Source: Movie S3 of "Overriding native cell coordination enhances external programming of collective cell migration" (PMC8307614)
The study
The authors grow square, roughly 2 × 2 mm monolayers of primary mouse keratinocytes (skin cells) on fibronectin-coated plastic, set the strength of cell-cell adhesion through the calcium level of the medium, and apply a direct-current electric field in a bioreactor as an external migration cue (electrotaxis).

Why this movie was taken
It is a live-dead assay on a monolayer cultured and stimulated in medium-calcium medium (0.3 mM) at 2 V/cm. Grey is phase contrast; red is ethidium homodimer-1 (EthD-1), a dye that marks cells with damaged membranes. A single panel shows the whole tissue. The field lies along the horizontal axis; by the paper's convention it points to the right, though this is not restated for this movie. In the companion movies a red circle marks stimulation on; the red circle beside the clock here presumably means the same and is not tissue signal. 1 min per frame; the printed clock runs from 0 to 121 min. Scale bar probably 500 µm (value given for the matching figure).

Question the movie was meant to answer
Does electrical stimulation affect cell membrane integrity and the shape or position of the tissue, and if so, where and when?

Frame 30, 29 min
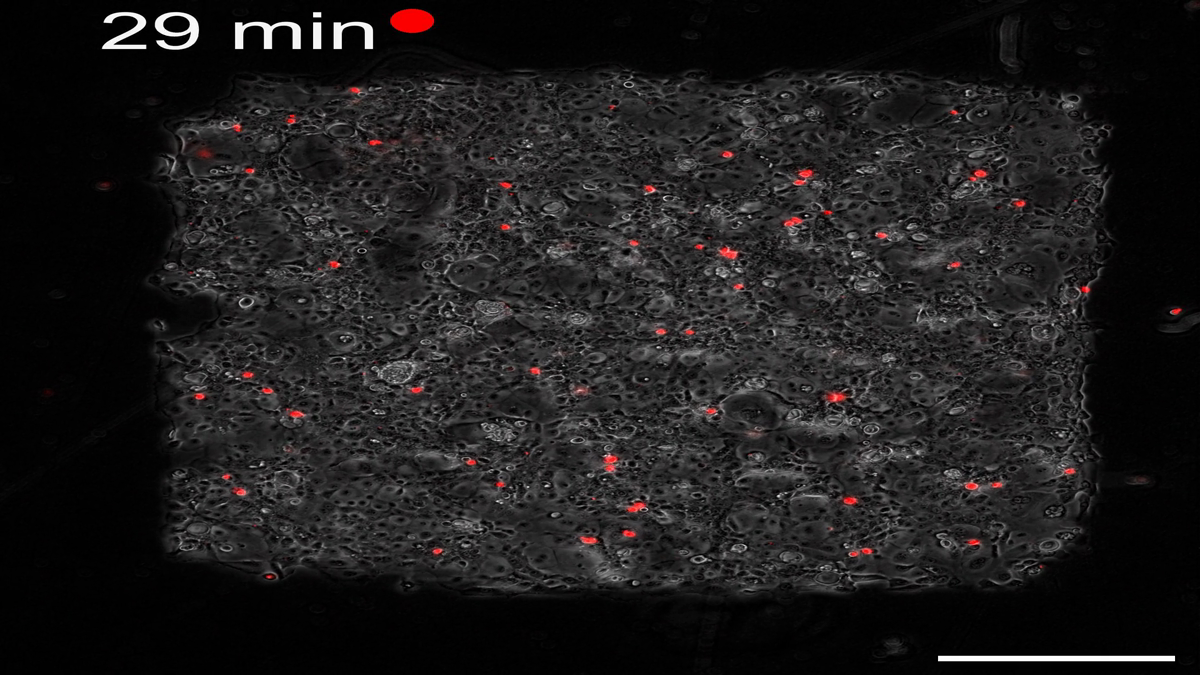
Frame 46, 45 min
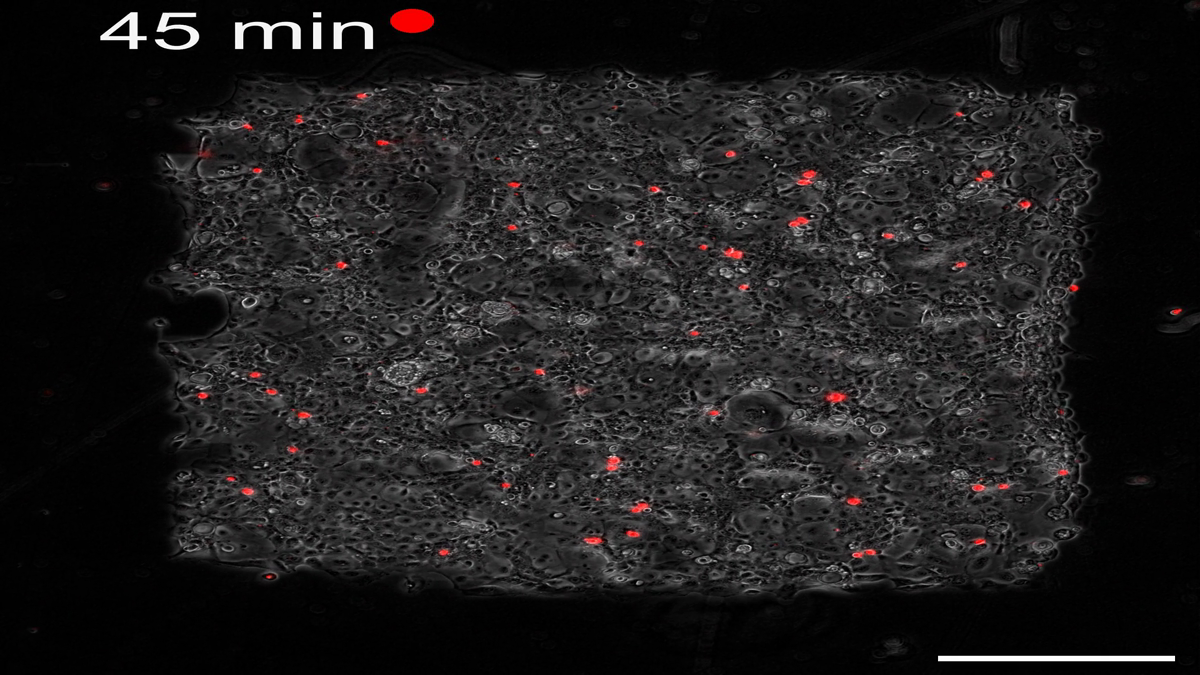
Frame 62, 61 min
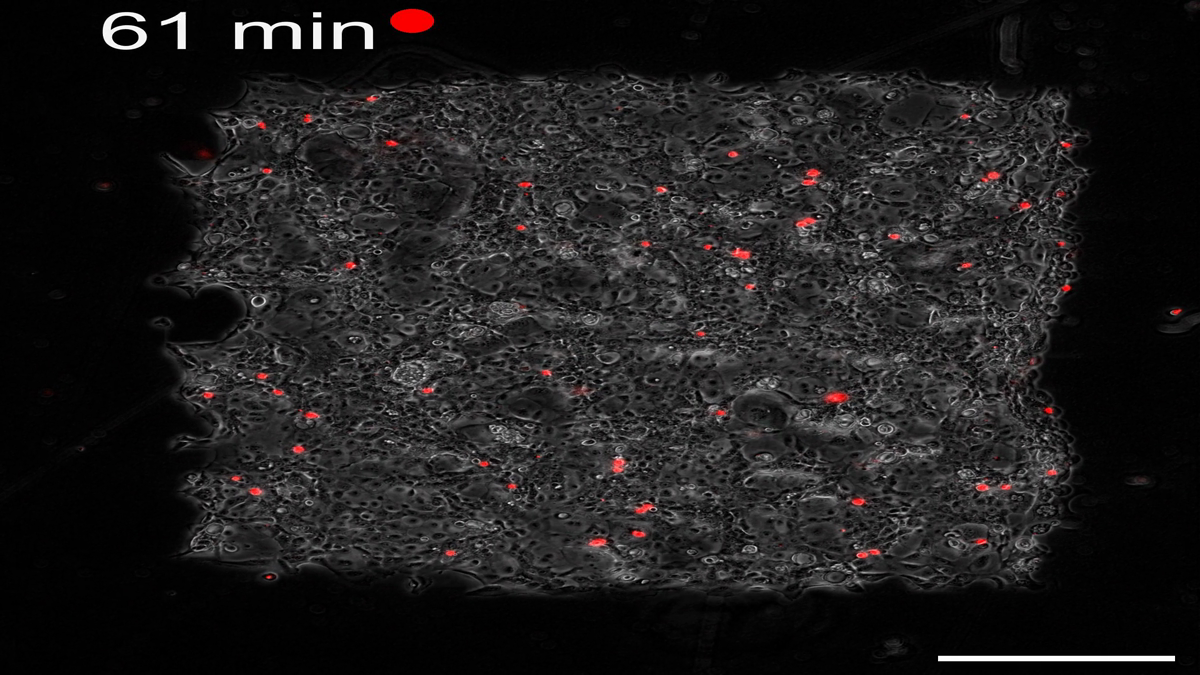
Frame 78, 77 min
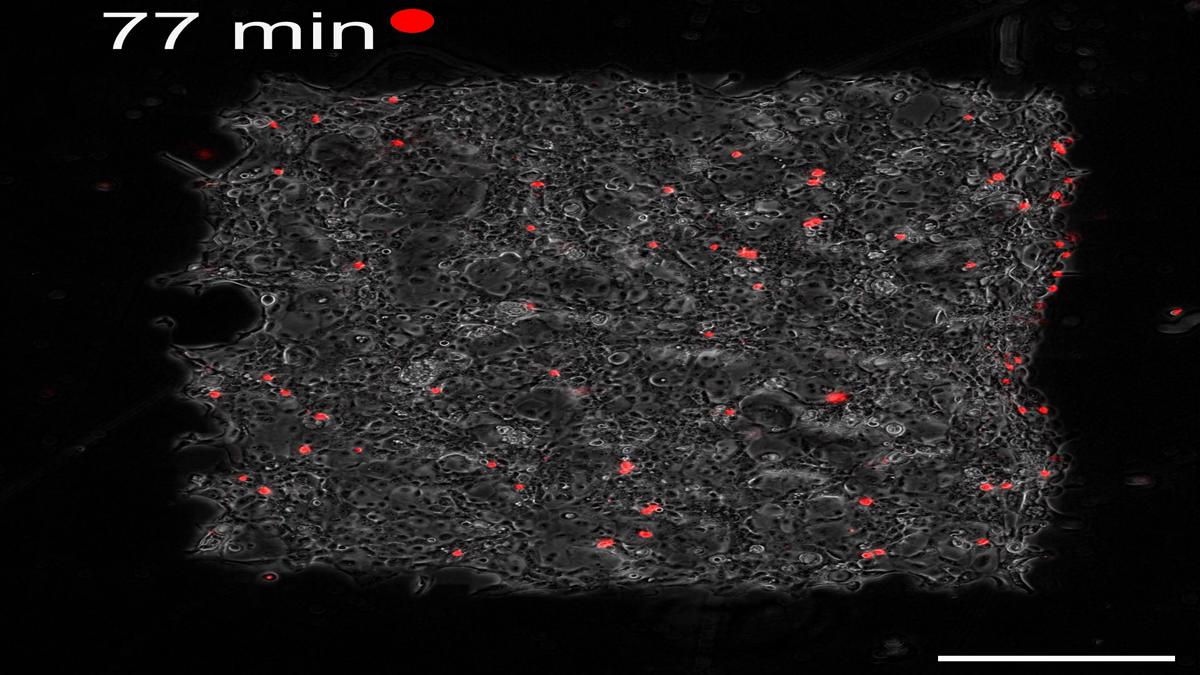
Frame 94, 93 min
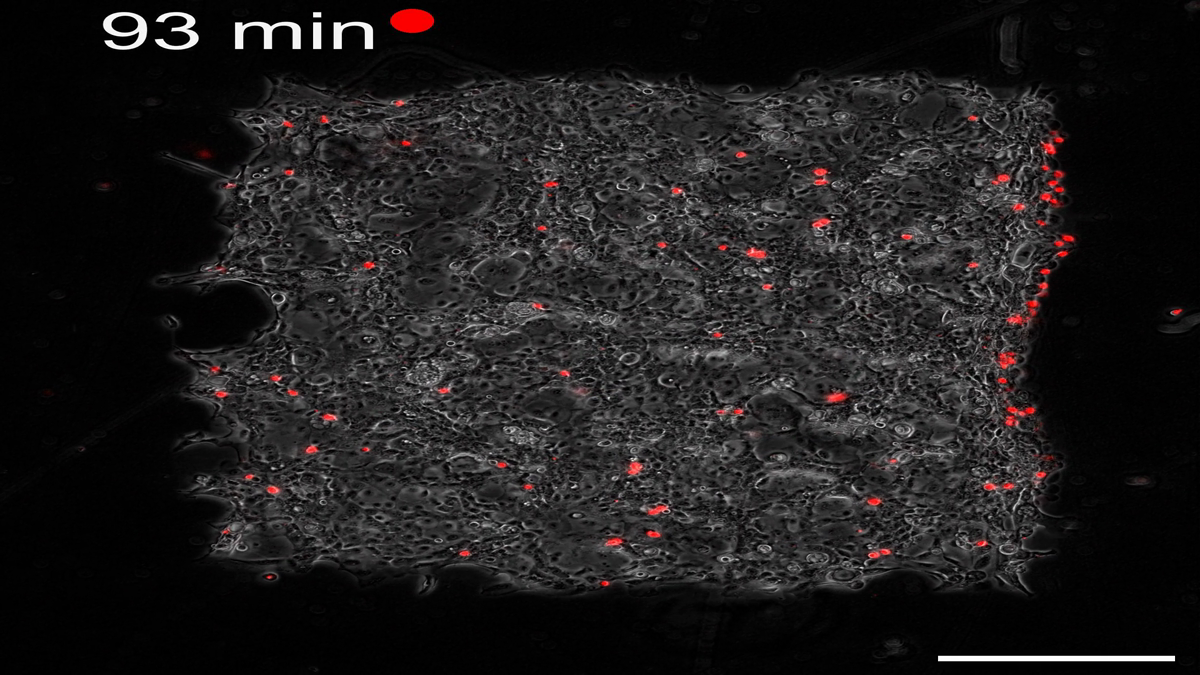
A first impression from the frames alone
A reversal of motion spreads from the front back into the advancing sheet. Seen: pre-labelled dead cells act as passive markers, and they reverse in order of distance from the front. The labelled edge cell is already moving back by about 24-29 min. A marker just behind the front advances until about 45-60 min, stalls, then is carried backward through 121 min. A marker slightly farther back advances until about 93 min and is clearly moving back by 117-121 min. One farther still is advancing at 121 min. Inference: the line where forward migration meets backward recoil moves rearward, like a jam front or progressive loss of grip, rather than a fixed collapse of the outer row. The notes mention single reversed cells but not the order. The markers are few and lie at different heights.

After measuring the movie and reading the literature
Recoil zone behind driven skin-sheet edge stops widening
When an electric field drives a skin-cell sheet forward, its front recoils and the backward-moving strip widens to about 140 micrometres by roughly 50 minutes and on average widens no further, a pattern that the paper's own velocity map (Fig. S5) already plots.

What cannot be tested here comes first: these movies carry no force, adhesion or layer-resolved signal, and only one tissue was filmed at 1 min per frame. The cause of the recoil, and whether the pattern is general, therefore stay open.

Cells in this sheet do reverse roughly in order of distance from the driven front. Three of nine tracked dead markers turn back, 84, 217 and 308 µm behind the edge, at about 21, 48 and 98 min. Three others at 236-292 µm, at other heights, do not clearly reverse, so the order is not strict. Points carried by the flow of the phase image from 120, 180, 240, 270 and 300 µm turn at median 32, 42, 58, 83 and 106 min. Along the same rows the flow turns at about the times the markers do, but recoils less at two of the three, so some slip of dead cells, or smoothing by the measurement, is possible. Stage drift along the field is under 0.3 px and a synthetic reversal line is recovered to one pixel.

A front invading the sheet describes the early phase only. From 22 to 46 min the zero-velocity line moves inward at 231 +/- 44 µm/h against 93 +/- 22 for the edge, and the strip widens at 25 of 32 heights. Its median width then stays at 136-142 µm. At 28 of 32 heights it does not widen later, but at 13 it narrows, so only the average is flat. When a velocity profile from about 50 min is frozen relative to the receding edge, it reproduces the later reversals (from 210 µm, 22 of 32 rows against 20 measured). Frozen in the laboratory it gives none of 32. Late cells are thus overtaken by a strip that travels back with the edge.

A backward strip is present in all four stimulated 0.3-1.0 mM tissues without DECMA or Y-27632. It is absent in one untreated 0.05 mM tissue and two no-field tissues, and at most weak in the E-cadherin-blocked tissues. This fits the dewetting-like recoil the authors propose, without proving it; blebbistatin makes it worse.

The paper already plots the pattern. In SI Fig. S5 the reversal line of a 0.3 mM tissue moves inward for 35-40 min, then follows the edge. Figs 1G, 2A and 4D,E agree; Fig. S6 shows only the damage. The nearest other paper opened, PMC8962779, reports inward waves of outward migration after the field stops. What remains is a number for the strip's width.

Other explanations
1. Front that keeps invading relative to the edge (first reader's jam front or loss of grip). For: true at 22-46 min (line 2.5 times faster than edge); 4 of 32 heights still widen late; in the laboratory frame the line does keep moving rearward. Against: 28 of 32 heights do not widen late; edge-frozen model suffices. Probability 0.15 for the whole movie.
2. Fixed collapse of the outer row. Against: points starting 240 µm back turn in 91% of rows by 105 min. <0.03.
3. Loose dead cells sliding on top. Against: phase texture reverses too. For: two of three reversing markers recoil more than same-row PIV (-19 vs +5 µm net; 15 vs 2 µm fall), so some slip or PIV smoothing is not excluded; 5x phase cannot separate layers. 0.1.
4. Drift, stitching or PIV artefact. Against: checks. <0.03. PIV near the edge early is poor (correlation about 0.5, gaps at 24-46 min), which makes the early line less certain.

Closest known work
PMC8307614 (source, opened): nearest; Fig. S5 plots the reversal line. Left over: the numbers for the strip width, its arrest, and the frozen-profile test. PMC8962779 (opened, passages): MDCK, inward-travelling waves of outward migration from the edges AFTER the field stops, and recoil at non-leading edges; same in being an edge-started inward front, differs in timing, direction and lack of leading-edge damage. PMC10925272 (opened, passages): edge/bulk cue-competition model in electrotaxing MDCK; leading edge advances. PMC5990758 and PMC4109844 (abstracts only): backward-propagating velocity or directionality waves without a field.

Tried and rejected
My earlier account, that late cells reverse by inflow into a stationary strip, was too simple: the lab-frozen model gives almost no new reversals, so edge recession is required. My earlier statement that markers and tissue turn together is narrowed: timing agrees roughly, recoil size does not. First PIV run gave no output, rewritten. S6 failed on scale-bar detection, rerun at 60 px = 500 µm; S1 bar is 79 px, so its near-zero speeds are overstated about 1.3-fold. Low-calcium PIV is gappy. Not run: kymographs of other 1-min tissues (none supplied), force or adhesion tests, S7-S10. Searches: checks.

